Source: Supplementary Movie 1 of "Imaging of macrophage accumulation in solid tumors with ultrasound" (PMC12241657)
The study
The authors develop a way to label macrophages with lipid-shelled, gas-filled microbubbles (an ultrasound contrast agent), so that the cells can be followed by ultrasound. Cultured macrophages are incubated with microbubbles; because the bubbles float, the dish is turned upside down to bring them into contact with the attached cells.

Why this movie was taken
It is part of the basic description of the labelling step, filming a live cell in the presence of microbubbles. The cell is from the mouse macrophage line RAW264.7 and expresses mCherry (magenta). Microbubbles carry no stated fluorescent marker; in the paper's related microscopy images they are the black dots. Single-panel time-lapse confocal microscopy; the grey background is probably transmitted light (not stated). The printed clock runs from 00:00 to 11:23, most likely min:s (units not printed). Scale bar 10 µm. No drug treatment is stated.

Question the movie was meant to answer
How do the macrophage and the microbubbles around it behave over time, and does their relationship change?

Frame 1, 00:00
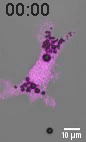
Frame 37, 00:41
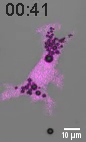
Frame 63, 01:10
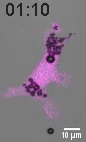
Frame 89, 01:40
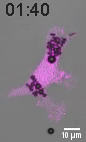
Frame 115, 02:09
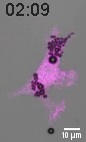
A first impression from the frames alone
The 'free' bubble is too still to be freely diffusing, so it was probably stuck or tethered before capture. Seen: before contact the bubble shifts only about 1 µm in 170 s, in one slow, steady direction, without visible jitter. Established physics: Stokes-Einstein puts a free 4 µm sphere in warm medium at about 0.15 µm²/s, or several µm of wandering in this time. Wall drag would reduce this, but probably not to a steady 1 µm. Inference: the bubble is probably adhered to the glass or tethered, perhaps by a filament too thin to show cytoplasmic mCherry. The cell would then have to break an attachment, which would change the reading of the first fast tug and of how inverted-dish labelling delivers bubbles.

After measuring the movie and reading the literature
The bubble was held still before capture
In one movie, the only bubble lying away from the macrophage jittered at least about 25 times less (as a diffusion rate) than a loose bubble should, so it was probably held to the dish before the cell reached it; what held it was not tested.

What was not tested comes first: there are no bubbles on cell-free dishes, no membrane or actin marker, and only one cell-free bubble (1 of 1) in one compressed movie. The other two movies cannot repeat it.

The question is whether the macrophage captured a loose bubble or one already held. Over the 139 s before contact the bubble moved 1.0 µm sideways and 0.26 µm along the other axis, in steps of 0.02-0.03 µm. A loose bubble of this size, pressed to a wall by buoyancy, should take steps of 0.35-0.54 µm. Wall drag, which the first reader left unquantified, slows it only three to four fold at gaps of 5-20 nm.

Compression is the main danger, and it did count against my first estimate. A pasted, heavily recompressed bubble loses part of its small motion, so the measured diffusion cannot be taken at face value. Even so, at the harshest setting the observed stillness lies below that of a bubble with D of 0.001, about 25-fold under the lowest free value. Halving the scale, as Fig 1e's 5 µm bar implies, or speeding the clock, leaves the same answer.

The 'steady direction' is less secure. A faint speck shifts similarly in x but oppositely in y, and is too smeared to separate sample drift from real creep. The bubble also moves 0.35 µm away from the cell and back.

Adhesion to the surface is the likeliest holder. If the dish was upright, as sketched, a loose bubble would rise about 12 µm/s; the orientation is not stated. A cell fibre remains possible, although no filament is visible and the bubble's steps do not follow the cell's. Against widespread sticking, the labelled field in Fig 1c has no obvious bubble on bare dish.

mCherry brightens around the bubble from about 157 s and the pull begins at 171-173 s with a 0.5 µm step. Colour blur can put signal inside the bubble, so contact time and overlap are approximate. Bond-breaking is an inference.

The passages and figures read (1-4) do not discuss it. Macrophages lifting surface-bound bacteria are already known. What remains is one event with an unusual target: a caution that this filmed uptake probably began from a held bubble, not a floating one.

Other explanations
1. Free bubble, slowed only by buoyancy and wall drag: under 3%. Predicted step SD at least 0.35 µm against 0.027; even CRF 40 leaves 0.154 or more at D 0.026.
2. Invisible cell tether or fibre: about 15%. Against: steps do not correlate with a bubble in the cell (r -0.01 x, -0.15 y) that moved 4.1 µm; no filament in averaged frames. For: thin membrane would not be seen at 0.625 µm/px; a dim front approaches from about 102 s; the file's compression weakens a step-correlation test. A stiff fibre on the glass cannot be excluded.
3. Codec, acquisition averaging or tracking artefact: about 5%. Recompression damps small steps but does not bring free motion to the observed level. Temporal averaging at acquisition could not be tested.
4. Slow drift is real creep rather than sample drift: cannot tell.
5. Wrong scale or clock: Fig 1e labels its bar 5 µm, making the bubble about 2 µm, and its 01:40 panel resembles movie 02:14-02:19 by eye. Neither rescues free diffusion.

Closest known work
PMC3791455 (passages opened): macrophages lift surface-bound E. coli with a filopodium-lamellipodium 'hook and shovel'. Same: a target held on the substrate is displaced after a lamellipodium arrives. Differs: specific FimH adhesion, bacteria, IRM/SEM and 15 time-lapse experiments; here one lipid gas bubble, unknown holder, no view underneath. Left as new: only that a pre-immobilised ultrasound bubble can be the target.
PMC12936041 (passages opened): PEI microbubbles on neutrophil-like cells; same labelling aim, nothing found on substrate-held bubbles.
PMC10620997 (search excerpt only): colloids adhered to glass; same physics, no cells.
Further searches gave no closer paper.

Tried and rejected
Free bubble with wall drag only: rejected. My earlier '100-500 times' ratio: withdrawn to 'at least about 25 times', because recompression damps small steps. Lamellipodium proven under the bubble by mCherry 'inside' it: rejected, since a control with no magenta inside read 6.5 inside after CRF 40 (0.0 at CRF 28), as much as the real signal at frame 143 (6.6) though less than at frame 149 (8.8) and frame 151 (12.2); contact timing by the ring signal is therefore approximate. Speck as a precise drift reference: rejected. Tug as proof of bond rupture: not accepted, no force or rebound measure. Many bubbles stick to the dish: not supported by Fig 1c.

